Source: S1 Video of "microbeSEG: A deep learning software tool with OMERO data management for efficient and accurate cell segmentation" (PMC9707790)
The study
The authors present an open-source tool with a graphical interface that uses deep learning to find and outline each individual cell in microscope images. It covers image storage (OMERO), training data creation, model training and application to new images. They test it on images of bacteria and of cultured human cells.

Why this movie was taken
It is an example of the tool applied to a time-lapse, from which cell counts, cell sizes and total cell area can be exported. The bacteria are C. glutamicum. The paper says its microbe data come from an automated time-lapse phase contrast microscope with a 100x oil immersion objective, with cells cultivated in a microfluidic device. The image is a single grey panel with no fluorescent marker. The yellow lines are the software's cell outlines drawn over the image, not a stain. No strain or treatment is stated. The file has 50 frames; frame interval, total duration and scale are not given, and no clock or scale bar is visible in the first and last frames.

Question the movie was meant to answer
How do the number, size and arrangement of the cells behave over time, and how well do the outlines follow individual cells?

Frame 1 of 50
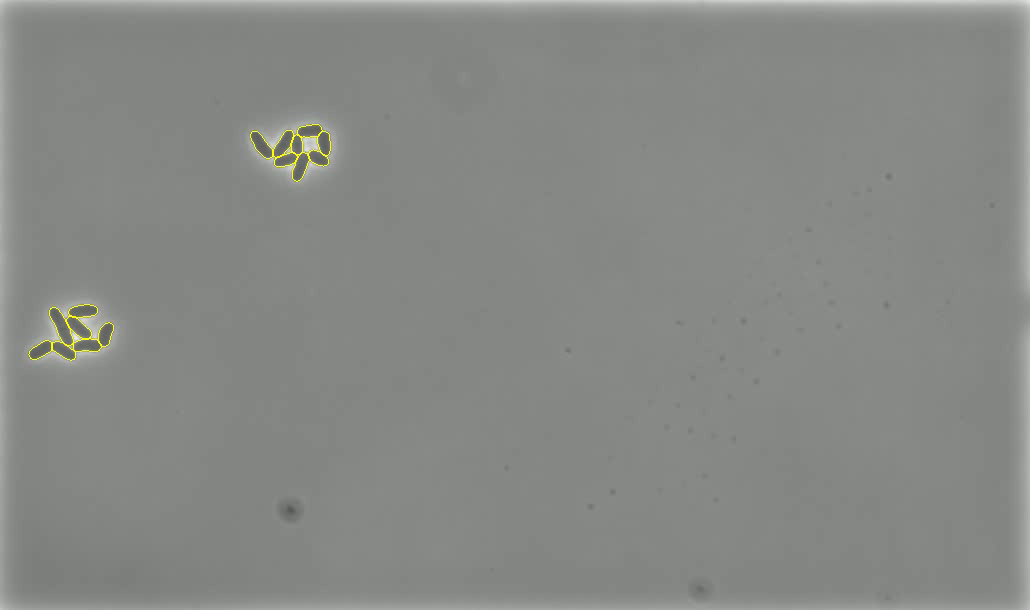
*Corynebacterium glutamicum* is a non-motile, Gram-positive rod, growing here in a microfluidic device that probably holds the cells in a thin layer while medium is supplied. From other work, the rod lengthens by inserting new wall at its poles, organised by the polar scaffold DivIVA, rather than along its sides. A septum then forms near mid-cell, and the daughters separate abruptly: the outer wall tears on one side first, so they swing apart around the remaining hinge into a V. Because the cells cannot swim, relatives stay together and a colony's shape records its recent divisions.

The movie tests whether growth and division can be read as cell number, size and total area, which requires each outline to follow one cell.

At the start, two small, separate microcolonies hold about eight and seven outlined cells, and most of the chamber is empty. Neighbours touch end to end or at sharp angles, leaving open gaps and even a ring of rods around a cell-free space, as expected from earlier snapping divisions. Lengths range from short, probably newborn rods to one long cell in the lower colony that may be nearing division, so the cells appear unsynchronised. Each founder may have been a single cell about three divisions back, but that is a guess. The outlines separate even touching cells well.

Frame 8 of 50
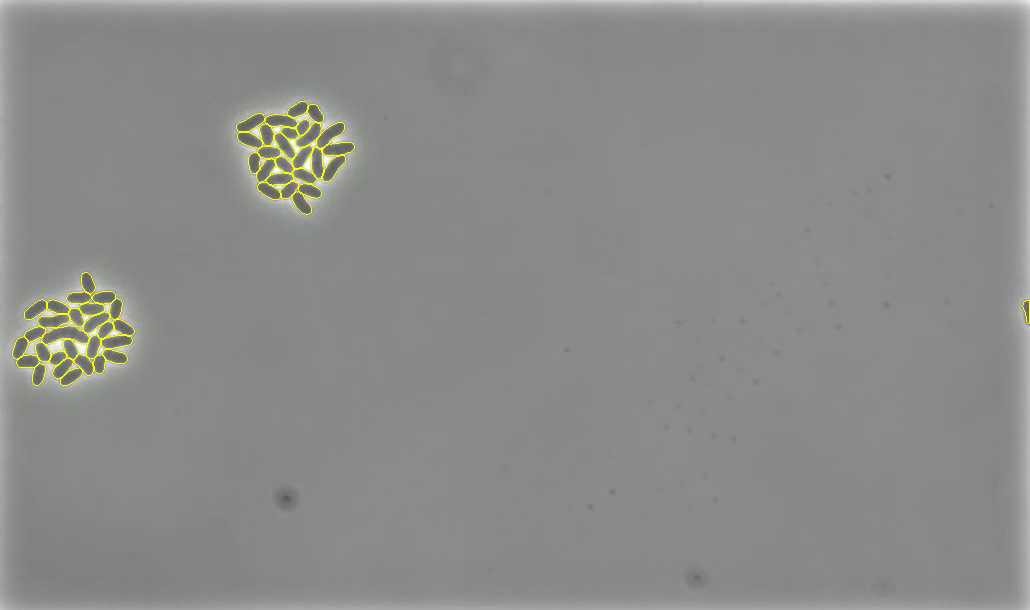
Both colonies are growing and dividing quickly, with outlined cells rising from about eight to 25 in the upper colony and from seven to 27 in the lower. That is nearly two doublings in seven frame intervals, at similar rates, suggesting neither colony is short of nutrients. Cells remain a mix of short and long rods, so division is keeping pace with elongation and remains unsynchronised.

The long lower cell did divide at once, and its daughters, like those of the upper colony's outermost cell, came to lie at an angle, consistent with snapping. Elongating and dividing rods have since filled the upper ring and pushed neighbours outward, turning loose chains into rounded, disordered clusters with small gaps.

One long, curved outline inside the lower colony may be a late-dividing cell bent by its neighbours, or an unresolved pair. A partial cell outlined at the far edge probably entered from outside the view, so it adds to the count without a birth here.

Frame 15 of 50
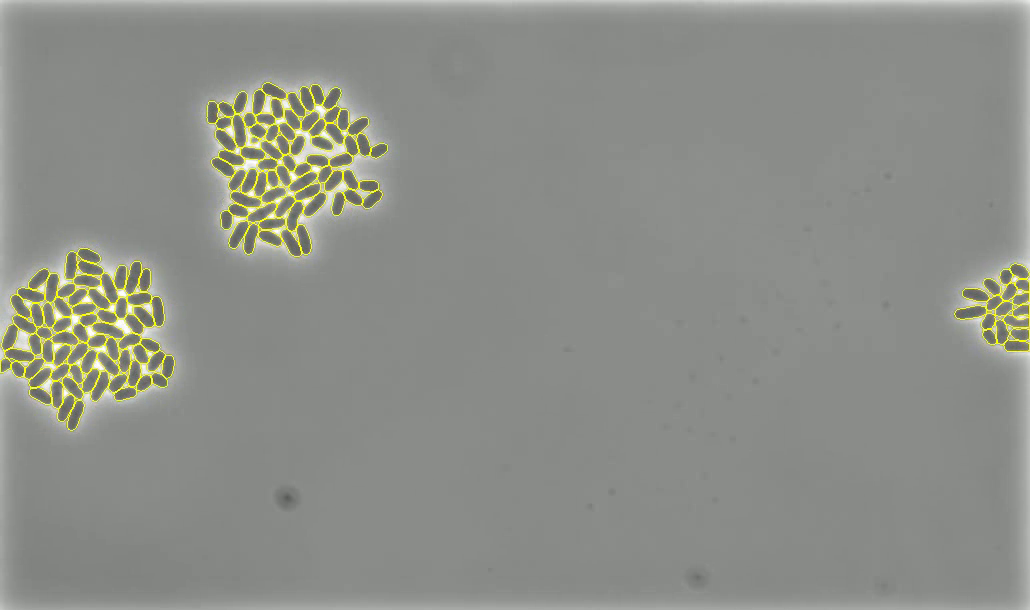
Both colonies keep multiplying together, each reaching about 67 outlined cells, roughly two and a half times as many as before. Growth is already a little slower: each colony's total cell area tripled over the first seven intervals but rose about 2.4-fold over these seven. The upper colony lies wholly in view, so lost cells do not explain its share. Short and long rods still span a similar range, so division roughly balances elongation. The matching drop in separate colonies hints at a shared cause, if the frame interval is constant.

Expansion is uneven: the upper colony pushed out a lobe of rods on its lower side, which then broadened, while internal gaps opened and closed. Elongating, snapping cells probably shove loosely packed neighbours toward free space. Several rods at the margins lie side by side or in tight Vs, as expected when daughters swing almost fully around their hinge.

The partial cell at the far edge proves to be the front of a third colony, now showing about 17 cells. Its count mixes births with cells pushed into view, while the lower colony, now cut by the opposite edge, will be undercounted. The unusually long outline is gone, so it divided or was a pair resolved later.

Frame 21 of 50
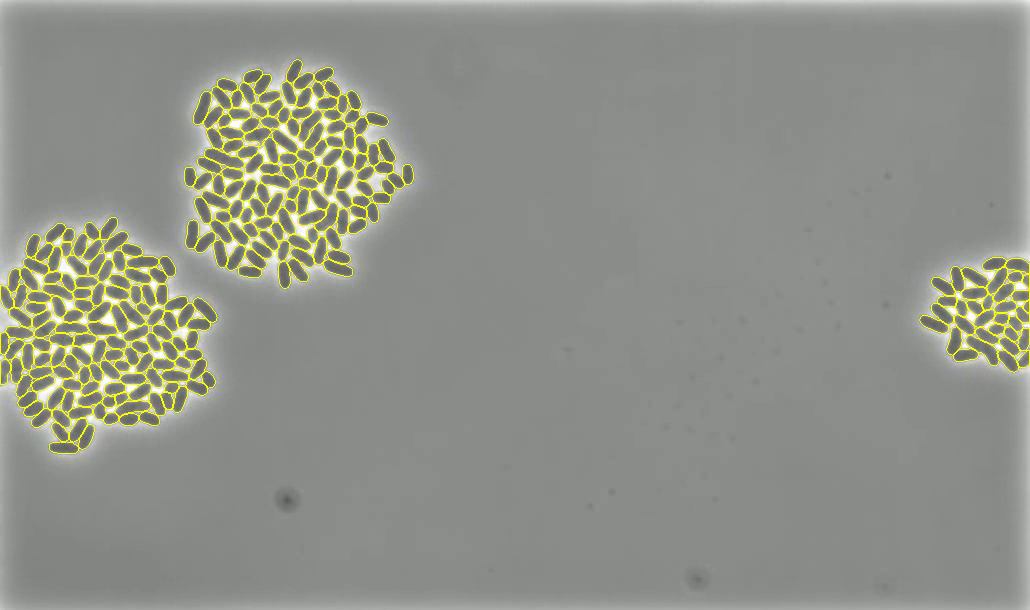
The bacteria are still growing fast but no longer exponentially at the early rate. The upper and lower colonies hold about 124 and 123 outlined cells, roughly 1.8 times as many as six intervals ago. The upper colony, wholly in view, now needs between seven and eight frame intervals to double its cell area, against between four and five at the start. The lower colony is losing cells past the edge, but this cannot explain the upper one. Short and long rods remain mixed even in the interior, so crowding has not visibly stopped division there. The median outlined cell is a little shorter than at frame 15.

Both colonies are rounding up as rods fill the bays between earlier lobes. At the upper colony's lower rim, two long neighbouring rods turned and were replaced within about two frames by several short ones, suggesting near-simultaneous division of close relatives, perhaps sisters. The lower colony's protruding pair likewise became a small cluster, and a rod on its flank swung outward within one frame, probably under pressure from neighbours or a snapping division.

The two colonies' facing margins are now about one cell length apart but still not touching. Cells remain in a single layer, so outlines stay largely separable.

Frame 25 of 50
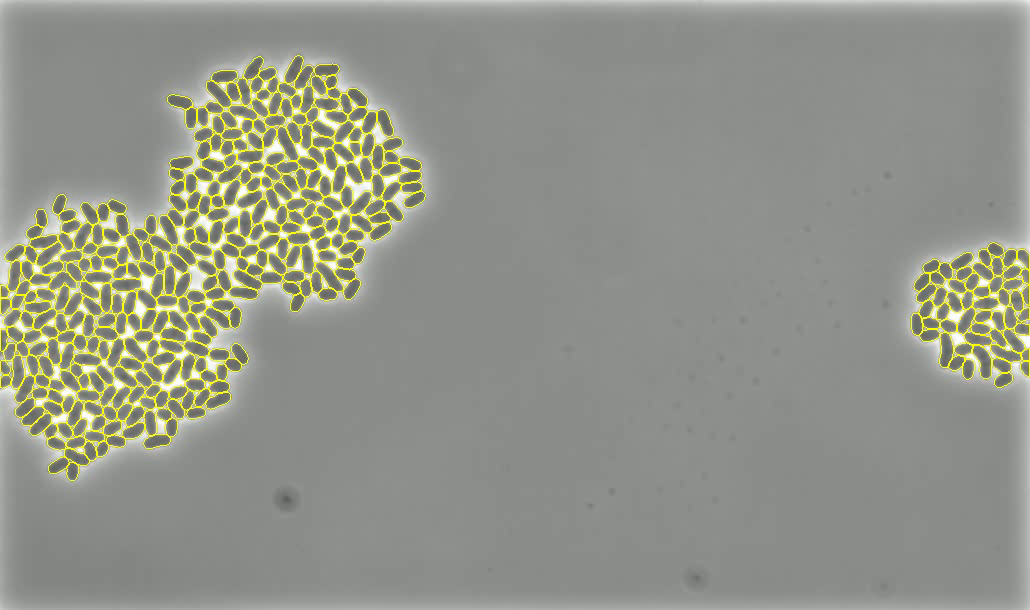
The two neighbouring colonies have grown into each other and now form one connected sheet. Rods at the upper colony's lower corner made first contact around frame 23. Cells from both sides then bridged the gap on either side of a small pocket, which had shrunk to about one cell's size by frame 25. Because these bacteria cannot swim, the meeting is probably driven by elongation and division behind the margins pushing the outer cells forward. No cell-free boundary persists, so contact shows no sign of inhibition.

Division continues at the rims. A long rod on the upper colony's outer flank was replaced within one frame by two shorter cells at nearly a right angle, and a crosswise rod at the lower tip gave way to a V, both consistent with snapping.

Growth keeps slowing: total cell area in the two colonies rose by about a third over four intervals, a doubling in about ten, more than twice as long as at the start. Cell number rose faster, by about 40%, so the average cell is getting smaller: division is outpacing elongation. The outlines still separate cells at the junction, though not their ancestry.

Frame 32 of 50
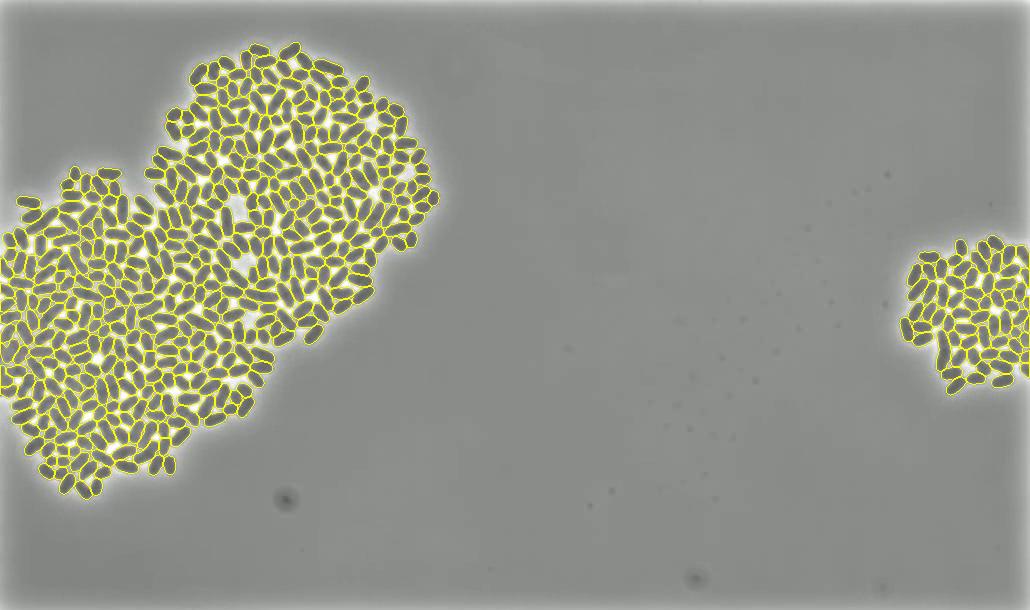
The bacteria's gradual slowdown has deepened sharply. From frame 25 to 32 total cell area and cell number grew only by about a quarter and 30%, whereas cell number rose about 2.5-fold over the same number of frames earlier. Most of this expansion came before frame 29; afterwards many neighbours stay recognisably in place. A few new short cells at the rims show that division has not stopped.

Crowding alone is an unlikely cause. Rods at free margins slow too, and by frames 29–32 all three colonies, including the separate third one, grow at about the same low rate. A shared change, such as nutrient limitation, accumulated by-products or altered flow, is possible, but the frames cannot say which.

Before the slowdown deepened, rods bridged the bay on the lower side of the junction, thickening the neck and trapping a cell-free pocket by frame 29. Two more gaps opened nearby, probably as pushing rods rotated and jammed. They remain at frame 32, somewhat reduced. The outlines correctly leave them empty.

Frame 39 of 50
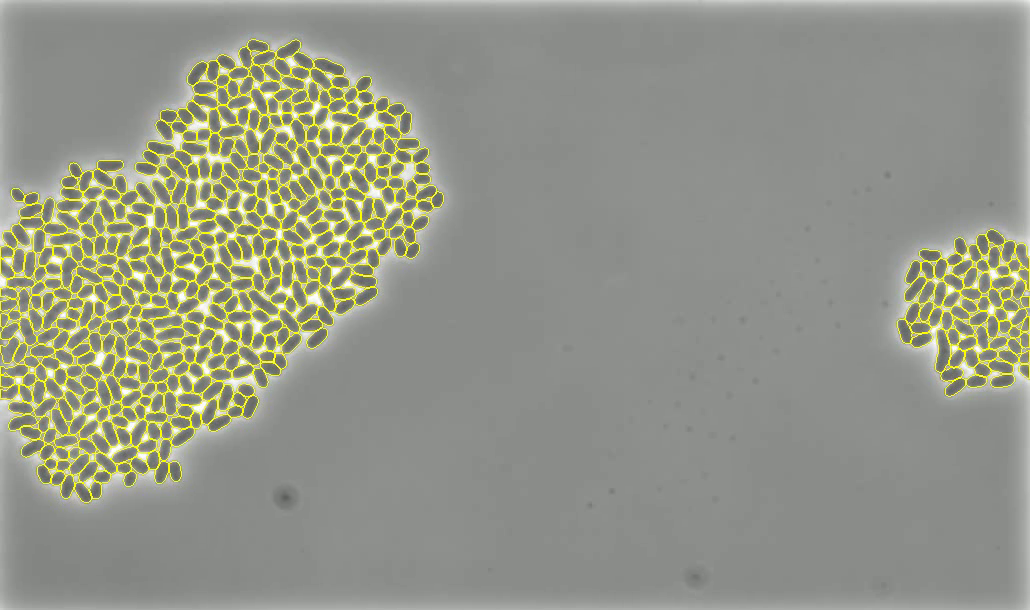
The bacteria are still growing, but much more slowly than early on: over these seven intervals cell number rose by about 7% and cell area by about 5%. Much of the visible rearrangement is now internal. The sheet's free margin crept outward by less than a cell width in most places, and many rim rods remain recognisable. Meanwhile the cell-free gaps near the junction closed: the upper one was largely gone by frame 37, and the middle one narrowed to a sliver by frame 39. Slow elongation and occasional division probably push rods into these spaces, the nearest place to yield.

Division continues: on the lower colony's outermost upper flank, near the edge of view, a rod was replaced between frames 34 and 35 by two short, angled cells, consistent with snapping.

The third colony also barely advances, and a long rod on its lower flank lengthens slightly but remains undivided throughout. That supports a shared slowdown rather than crowding alone, though its cause remains unknown. The outlines still follow most individual cells.

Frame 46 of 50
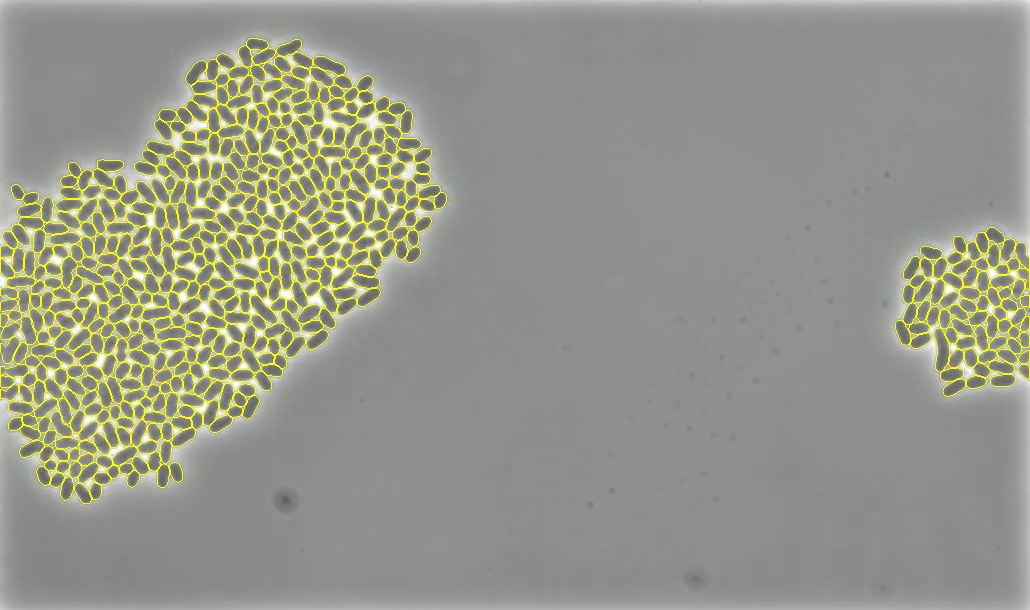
The bacteria have nearly stopped expanding. Over seven frame intervals, a span in which cell number once rose about 2.5-fold, it rose by only about 2%, and the colony margins advanced by a fraction of a cell width. The creep is outward on opposite sides while fixed specks in the chamber stay still, so it reflects residual growth rather than drift. The smaller third colony creeps slightly more than the sheet.

Division has become rare but has not ended, even beside open space. At the sheet's lower margin, by the edge of view, a rod was replaced between frames 39 and 40 by two short cells, and at the third colony's facing edge another gave way between frames 40 and 41 to two short, angled cells, consistent with snapping. By contrast, the rod lying alone beside the bay between the two merged colonies and the long rod in the third colony remain undivided and no longer lengthen measurably. Just inside the lower margin, one rod kinked abruptly between frames 41 and 42 yet kept a single outline, so it may be a snapped pair counted as one.

The cells stay dark in phase contrast with no visible lysis, so growth arrest fits better than widespread death, although viability is not measured. A near-halt with open space beside both the sheet and the third colony again points to a shared limitation, such as nutrient depletion or altered flow.

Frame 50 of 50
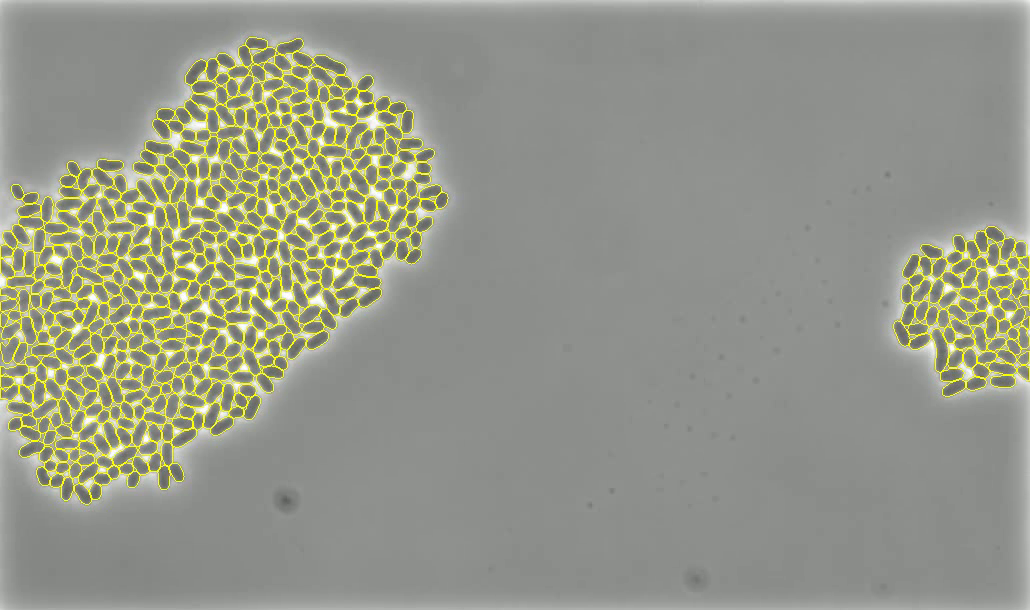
The bacteria remain almost arrested to the end, but a few still divide. Over these four intervals nearly every rim rod keeps its neighbours, and the lone rod beside the bay and the long rod in the third colony are still undivided. Deep in the sheet, a short rod was replaced between frames 48 and 49 by two nearly round cells. The kinked rod near the lower margin was outlined as two cells only at frame 50, so either it divided late or the outlines lagged behind an earlier snap. Cell number rises by less than 1%. The sheet's lower-right flank and the facing edge of the third colony each creep outward by only a small fraction of a cell width, again as residual growth rather than drift.

Rods beside open space grow as little as crowded ones, so a shared limit on growth still fits best. Its cause is unresolved, and the comparison assumes a constant frame interval. With so little movement, most outlines stay stable on individual cells.

Overall, the colonies grew from 15 cells to nearly 580 visible ones. Growth was fastest at first, slowed steadily, then reached a plateau, and the typical cell ended shorter than it began.

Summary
*C. glutamicum* is a non-motile rod. From other work, it elongates at its poles, and its daughters snap apart into a V, so relatives stay together in irregular clusters [PMC8594916, PMC4999543]. At frame 1, two microcolonies held eight and seven cells. They reached 25 and 27 cells by frame 8, about 67 each by frame 15 and about 124 each by frame 21. A third colony entered from the far edge. Several rods were replaced by angled pairs, consistent with snapping.

Growth slowed gradually. Cell area first doubled in between four and five frame intervals, but in the upper colony this took between seven and eight by frames 15–21, and for the merging colonies about ten by frames 21–25. Growth behind the margins probably pushed outer cells forward; the two neighbouring colonies touched around frame 23 and formed one sheet by frame 25. Expansion then fell sharply, slow growth filled most junction gaps by frame 39, and from frame 39 cell number rose by less than 3%, with rare divisions to the end and no visible lysis. All three colonies slowed together, so a shared limitation fits better than crowding alone; its cause is unknown.

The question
The movie answers the question largely. Cell number rises near-exponentially only in about the first eight frames, slows steadily through frame 32 and approaches a plateau of nearly 580 visible cells (39–50). Arrangement is also clear: loose clusters round up, merge into one sheet around frames 23–25 and fill many gaps. Cell size falls: short and long rods coexist throughout, but median outlined length drops by about a quarter, mostly before frame 25. Without time or scale, no doubling time in hours or absolute size follows.

The outlines separate most touching cells, even in the dense sheet. Doubtful cases include the long outline at frame 8 and a kinked rod outlined as one cell from frame 42 to 49. They carry no identities or ancestry, and cells crossing the edges bias counts.

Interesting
1. Growth slows gradually and together in separate colonies, even beside open space. This could mean nutrient depletion, by-products or altered flow. In perfused chambers, steady medium supply is expected to keep growth going [PMC10318409], so supply here may have weakened. I am confident of the slowdown if the frame interval is constant, but not of its cause. Restoring fresh medium while monitoring flow would test whether growth resumes.

2. Cells become shorter, while width changes little. Division probably outpaced elongation as growth slowed, giving smaller cells. Rods at open margins shorten too, so crowding of the outlines is not the whole explanation. In flask cultures, stationary cells were also shorter than growing ones, about 1.7 against 2.6 µm [PMC3917458]. My confidence is moderate to high, limited by the few cells at the start. A membrane stain would confirm that short outlines are single cells.

3. One long rod on the third colony's lower flank, more than twice the median length, lengthens slightly until about frame 39 and then stops, undivided. It could be division-arrested, simply starved before dividing, or two cells outlined as one. I am confident that the outline persists, not that it is one cell. Membrane and DNA stains would show septa and nucleoids, and fresh medium would show whether it can divide.

